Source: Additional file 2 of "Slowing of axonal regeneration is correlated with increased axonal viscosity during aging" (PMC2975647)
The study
The authors culture sensory neurons from the dorsal root ganglia of neonatal and adult rats, measure how their axons grow, and use force-calibrated needles to measure mechanical properties of the axons.

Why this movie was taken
It is the adult example of normal, unpulled axon growth; Additional file 1 is the neonatal counterpart. Neurons were grown 2-3 days on polyornithine-coated plastic and stained with MitoTracker Red on the day of imaging. Mitochondria docked in the axon serve as position marks along its framework. Left: phase contrast, showing axon shape. Middle: MitoTracker fluorescence, shown in grey. Right: a kymograph made from the fluorescence, with position vertical and time horizontal; it is complete from the start, and a dot moving along its top marks the current time. Images were computationally straightened along one branch. Clocks are h:min; fluorescence runs from 0:00 to 3:10, and phase images were taken less often. Vertical bar 20 µm; the arrow's length is 1 hour.

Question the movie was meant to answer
While the axon grows on its own, do the docked mitochondria along it change position, and if so, where and how?

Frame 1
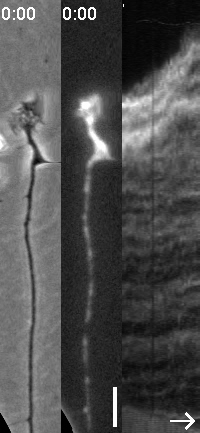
This adult sensory neuron is extending an axon led by a growth cone, the motile tip where actin and adhesions pull the cell forward over the polyornithine. Behind it, the shaft is a narrow cable of microtubules and neurofilaments, supplied from the cell body by motor-driven transport. Most axonal mitochondria are docked to this framework at any moment, so MitoTracker shows how the framework itself moves. If the axon lengthens only by assembly at the tip, docked mitochondria should stay put; if the shaft stretches or is drawn forward, neighbours should drift together, with speed depending on distance from the tip. A mitochondrion carried by motors would instead move fast and independently of its neighbours.

At the start, the growth cone is spread and ragged-edged, which suggests an active tip. About 30 µm back, the axon widens into a triangular junction giving off a thin side process, probably a branch that may also anchor or tug on the axon. Mitochondria crowd the growth cone and the segment back to this junction, too densely to separate, perhaps partly because the axon is thicker there. Behind it they form spaced beads along a slender shaft, the better position marks. The kymograph already shows the tip will advance; what the shaft does is the question.

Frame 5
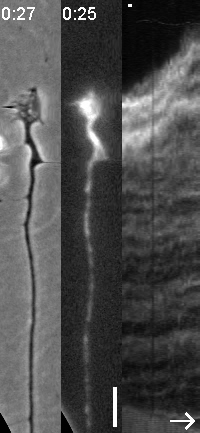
The growth cone is advancing while remodelling its outline: its leading edge has moved forward by about 4 µm, and its ragged margin has become more angular, with a spike-like process reaching sideways. This probably reflects actin-driven protrusion and new adhesions being tried in several directions.

Just behind the tip, mitochondria have shifted forward. The dense cluster at the triangular junction thins and its bright part now lies a few micrometres nearer the growth cone, while the mass inside the cone grows broader. The junction's outline and its side process stay put, so the contents moved relative to a membrane that is probably held by adhesion. That fits forward flow of the distal framework, but motor-driven transport could also redistribute a cluster too crowded to track individually.

Farther back, the beads keep nearly the same positions and the shaft keeps its bends. One phase-dense knob on the flank of the shaft, about 10 µm behind a small fixed side process, has edged forward by 1-2 µm at 0:15 and perhaps 3 µm by 0:27, when it is faint. It could be a particle or membrane stub riding on the shaft. Over 25 minutes, then, the clear mitochondrial movement is confined to the distal axon, with a hint that something on the shaft moves too.

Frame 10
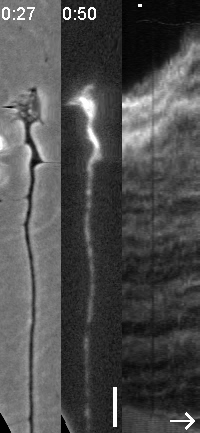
The growth cone is splitting its effort between two directions. From about 0:35 a thin process reaches 3-4 µm ahead of the main mass, while the sideways one persists, brightens and briefly looks forked. MitoTracker signal in both suggests that membrane-rich cytoplasm, perhaps with mitochondria, is entering them. Behind them the broad mass narrows into a tapering neck, probably as the rear of the cone consolidates into new shaft.

At the triangular junction, the stained corner draws in toward the axon by roughly 3-4 µm. The corner may be losing its adhesion and being pulled straight by axial tension, or mitochondria may simply be leaving it; phase has not been refreshed since 0:27, so the membrane's position is unknown.

The bright segment between junction and cone makes little further net progress, which weakens my earlier suggestion of forward flow as a steady process. The beads farther back hold their positions within the flicker, so any drift of the shaft remains too small to resolve.

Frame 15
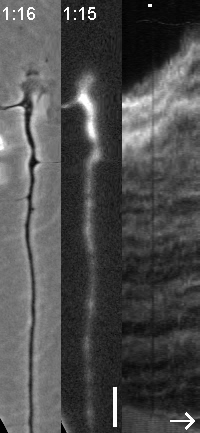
The axon is turning the back of its growth cone into new shaft while fresh spreading begins ahead. Where the ragged cone stood at 0:27, phase now shows a smooth, narrow cable ending in a flat, pale veil. The stained forward process extends roughly 6 µm and broadens by 1:15, probably as organelle-bearing cytoplasm fills new lamella. The sideways process thins and lengthens beyond the imaged strip, keeping some MitoTracker signal, so it may become a branch.

The rear of the dense mitochondrial segment moves gradually forward by about 5 µm while its front moves only about 1 µm, leaving a dimmer gap ahead of the triangular junction. This revives the forward-flow idea I had played down, although the segment is compacting rather than stretching, and transport within an unresolved cluster remains possible. Phase confirms that the junction's membrane shrank to a small swelling, while its side process stays attached at nearly the same place; axial tension probably contributes.

Farther back, the shaft's bends and its small side process hold still, and the beads show no shift I can distinguish from flicker and slight defocus. The phase-dense knob on the shaft's flank is the exception: it stands out again about 2 µm farther forward than at 0:27 and 5 µm from its place at 0:00, closing on the fixed side process. Some material on the shaft is therefore creeping forward past anchored landmarks.

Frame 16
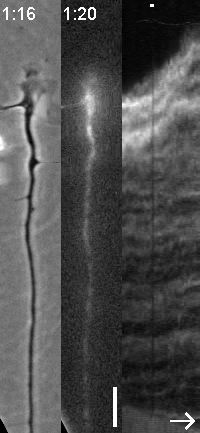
The axon makes no resolvable advance in these five minutes. MitoTracker signal dims along its whole length at once, and the kymograph shows this as a single dark column with the same bands resuming beyond it, so this is a brief imaging dip rather than mitochondria depolarising or leaving.

With less glare, the crowded segment resolves into two masses about 13 µm apart, one in the neck where the sideways process leaves and one nearer the old triangular junction. Both keep their positions along the axon, so the forward shift described earlier is slow, with no fast run visible here. The neck mass looks less drawn out toward the sideways process, which keeps a faint thread of signal. Organelles may be settling into the main axis, but the dimming could hide that corner, and phase is still from 1:16. The beads behind are too faint to judge.

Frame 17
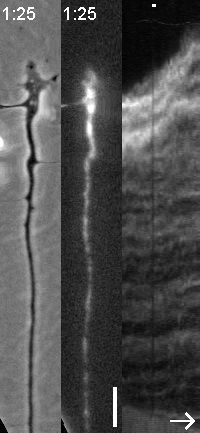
The growth cone is turning its flat veil back into a thicker, organelle-containing body while trying new directions. Since 1:16 the pale lamella has become a darker, granular centre with short arms, one knobbed process forward and another reaching about 10 µm sideways. Actin-driven protrusion and selective adhesion probably set these arms, while microtubules and organelles fill the centre behind them.

MitoTracker signal returns along the whole axon with the same pattern, confirming that 1:20 was an imaging dip. The neck mass now shows two clumps, either side of the older side process, and weaker signal reaches into the new growth cone. The corner toward that process is visible again, so the retreat into the main axis I suggested at 1:20 was probably due to dimming. The spot of signal inside the process could be a mitochondrion.

The rear mass moves by 1 µm at most, and the triangular junction and side-process base stay put. The proximal beads show no clear displacement.

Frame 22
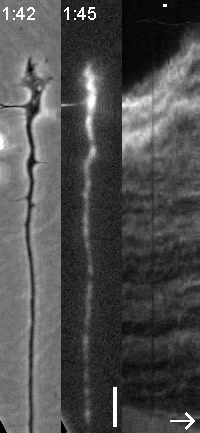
The axon is filling its new growth cone with organelles while favouring forward growth. MitoTracker signal, faint in the cone at 1:25, becomes strong throughout it, and its front advances about 3-4 µm. In phase, the forward process becomes pointed while the sideways arm thins and shortens, so adhesion or actin support is probably being lost there.

Behind the cone, the neck mass and the rear mass both shift forward by roughly 3-4 µm, the rear one dimming and stretching out. The bases of both side processes stay put, so contents are again moving past a largely fixed membrane. Neighbouring masses moving together favours flow of the distal framework over independent motor runs, although their changing shapes leave room for transport. The thin process at the triangular junction has shortened to about half its visible length, so it is unlikely to be a firm anchor or a stable branch, as I had suggested.

The shaft behind now begins to move as well: its beads, and the dark gaps between them, edge forward together by about 1 µm, and the phase-dense knob gains about 1.5 µm. The shift is small, but it is shared along some 100 µm of axon while its bends and side processes stay fixed, as expected if the framework there is drawn slowly forward inside an anchored outline.

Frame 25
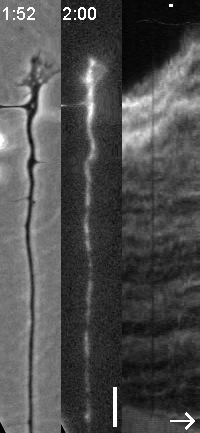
The growth cone is broadening again and loading organelles into one flank, while the neck behind it becomes new shaft. By 1:52 the pointed forward process has become a blunt, pale lamella, and the right-hand arm has re-extended well past its earlier reach, so its loss of support was only temporary. A faint MitoTracker haze appears there from 1:50 and forms a fan by 2:00; it lacks distinct rods, so it could be dye-bearing cytoplasm or out-of-focus mitochondria. The stained front advances about 2 µm.

In the neck, phase shows a narrower outline, and the dense signal thins into a slimmer column. A clump behind the older side process appears to end up about 6 µm forward, nearly level with its base, which stays put. The clumps merge on the way, so I cannot trace it with certainty; the upward-sloping distal kymograph bands favour gradual forward flow, though transport may contribute.

The shaft beads farther back creep forward by another 0.5-1 µm, and by 1:52 the phase-dense knob has moved about 1.5 µm closer to the small side process, which has not moved. The most proximal bead goes the other way, ending about 1.5 µm nearer the cell body, so this is not a shift of the whole image.

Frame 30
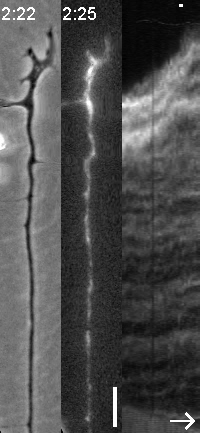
The growth cone is splitting into two branches, and the longer, right-hand one now leads. Between 1:52 and 2:22 phase shows the broad lamella resolve into two thick arms. The leading arm's tip is about 10-13 µm beyond the old front. The MitoTracker fan narrows from about 2:10 and is a clear Y by 2:20. The lamella between the arms has probably collapsed as microtubules and organelles gathered where adhesion held. The leading arm carries only faint signal by 2:25, so it probably outran most of its mitochondria.

Behind the fork, the mass in the cone narrows and its brightest part works forward by about 4 µm, unevenly. The neck clump creeps forward about 2 µm, then largely holds at the base of the older side process from 2:10. In motor neuron axons stalled mitochondria are often found at branch points (PMC6134038), so local docking may be limiting it here; flow is not uniform even distally.

The thin process at the triangular junction is long again, so my view that it was retracting was premature. The shaft beads look sharper and have crept forward about another 1-2 µm, while the phase-dense knob reaches and merges with the base of the small side process by 2:22. A MitoTracker bead settles at that base from about 2:15 and stays there, so side-process bases seem to hold mitochondria while the shaft between them moves.

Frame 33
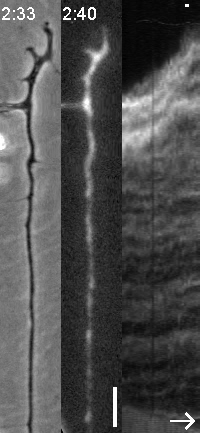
The axon is committing to the right-hand branch: organelles are filling the leading arm while the other arm weakens. By 2:33 phase shows the leading arm's tip about 3-4 µm farther on, its rival thinned and hooked, and the growth cone body behind the fork narrowed toward shaft. By 2:40 MitoTracker signal runs along the leading arm, continuous with a dense mass at the fork. This suggests organelles catching up with the tip I thought had outrun them, although focus changes affect the faint arms.

The mass behind the fork redistributes forward by several micrometres, mostly after 2:30, leaving dimmer signal behind, while the clump at the older side process stays put. Either the framework between them is stretching or motors are moving mitochondria toward the fork; the continued hold supports local docking at that branch point.

The shaft beads sit about 1 µm farther forward again, continuing the slow drift that began after 1:25, while the most proximal bead holds its place. The gently rising kymograph bands show the same drift, so the framework of the shaft is still being drawn forward, far more slowly than the contents of the tip.

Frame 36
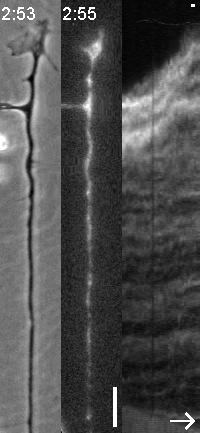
The growth cone is reversing its split: the weaker arm has re-spread instead of being lost, so I was premature in saying the axon was committing to the right-hand branch. By 2:53 phase shows a broad, pale lamella around the former fork, extending well toward the weaker arm's side, while the foremost tip has barely advanced. Renewed actin protrusion and adhesion probably rejoin the arms, and the cone's rear narrows to a smooth, straighter neck.

The mass at the former fork gathers into a compact clump about 4-6 µm farther forward, leaving a thin, dim gap behind it. Mitochondria at the small spur stay put and those at the older side process do not advance, so this gap opens by local framework stretching or by motor transport. The side process at the triangular junction has faded again, so its attachment looks weak.

Mid-shaft beads creep forward by another 0.5-1 µm, but those nearer the cell body and the most proximal bead no longer move. The slow drift is therefore weakening from the proximal side, even as the contents of the cone keep advancing.

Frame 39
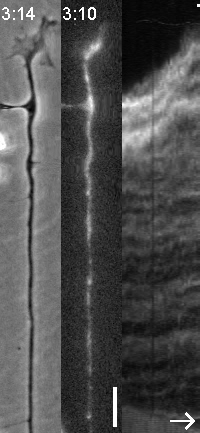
The growth cone is pulling back its broad lamella and favouring the right-hand arm again, so the re-spreading at 2:53 was transient. By 3:14 the veil has shrunk to spiky remnants, while the foremost tip has hardly advanced. The cone's mitochondrial clump stretches into a streak along the leading arm. Behind it, the small spur is absorbed and the neck swings sideways, probably because lost adhesion let tension realign it. The spur's clump elongates and the dim gap behind the cone fills, through local stretching, transport or both.

The shaft beads now stay in place, so the slow creep has paused along with the tip. Over the whole kymograph, the stained front advances roughly 30 µm, and distal bands rise by up to about 20 µm before some level off at the older side process. Bands farther back rise by about 4-6 µm, nearly all between 1:25 and 2:55. Only beads at side-process bases fail to follow; the most proximal one, beside another thin process, ends 3-4 µm nearer the cell body. That gradient suggests the distal framework stretches most while the shaft behind is drawn forward slowly, although motor transport within the crowded clusters cannot be excluded.

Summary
This adult sensory axon grows by repeatedly spreading a growth cone, filling it with organelles and narrowing its rear into shaft. Actin protrusion and adhesion probably drive the spreading, while tension and microtubule bundling probably shape the neck. The ragged cone at 0:00 split its effort between forward and sideways processes by 0:50. By 1:15 its old site was smooth shaft carrying a lasting side process, with a pale veil ahead. Mitochondria filled the new cone by 1:45. It forked by 2:22, re-spread at 2:53 and favoured the right-hand arm again by 3:14. The stained front advanced about 30 µm in 3:10, roughly 9-10 µm/h, faster after the first hour and a half (about 11 against 7 µm/h). Meanwhile the crowded mitochondria of the last 30 µm at 0:00 became spread along a longer, slimmer distal axon. Behind them the shaft's outline and side processes stayed at nearly fixed positions, while its mitochondria crept forward from about 1:25 to 2:55.

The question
Largely answered: yes, and not only at the tip. The distal bands rise by up to about 20 µm and separate, as expected if the distal framework stretches; the rear mass moves from near the triangular junction to the base of the older side process. From about 55 to 155 µm behind the starting tip, beads and the gaps between them move forward together by about 4-6 µm. They hardly move before 1:25, advance at roughly 2-3 µm/h until 2:55, then pause with the tip. Phase landmarks on the shaft and the base of the older side process do not move with them, so this is not image drift. The speed is far below motor transport, and close to the 2-3 µm/h reported for docked mitochondria along Drosophila axons on polyornithine, where the growth cone also moved faster than the shaft (PMC3823856). The most proximal bead is an exception, ending 3-4 µm nearer the cell body. Distal crowding prevents single-mitochondrion tracking, so motor transport remains possible there.

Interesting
1. Side processes hold their positions while the contents of the axon pass them. A phase-dense knob on the shaft's flank also moves about 8 µm forward between 0:00 and 1:52, faster than the nearby beads, then merges with a small side process that stays fixed. Adhesion may pin the processes while the framework, and perhaps some surface material, slides past. Moderately sure. Test: track surface-bound beads, photobleached tubulin and mitochondria together, with and without adhesion-blocking antibodies.

2. Mitochondria at side-process bases stop following the flow: the clump at the older side process from about 2:10, a bead at the small side process from 2:15, and the most proximal bead, beside another thin process. Local docking might supply energy to these processes, or a thicker axon may simply hold more. The hold is fairly sure, docking less so. Test: image with a cytoplasmic volume marker and deplete syntaphilin.

3. The cone's rival arms alternate in dominance (1:25-1:52 and 2:22-3:14), and strong MitoTracker signal reached the leading arm only after it extended. Organelle entry may stabilise an arm rather than start it; in cortical axons mitochondria likewise follow new collaterals and stabilise them (PMC10958033). Low confidence, given sparse phase images and focus changes. Test: image actin, microtubules and mitochondria every few seconds, and recruit mitochondria to one arm with light.

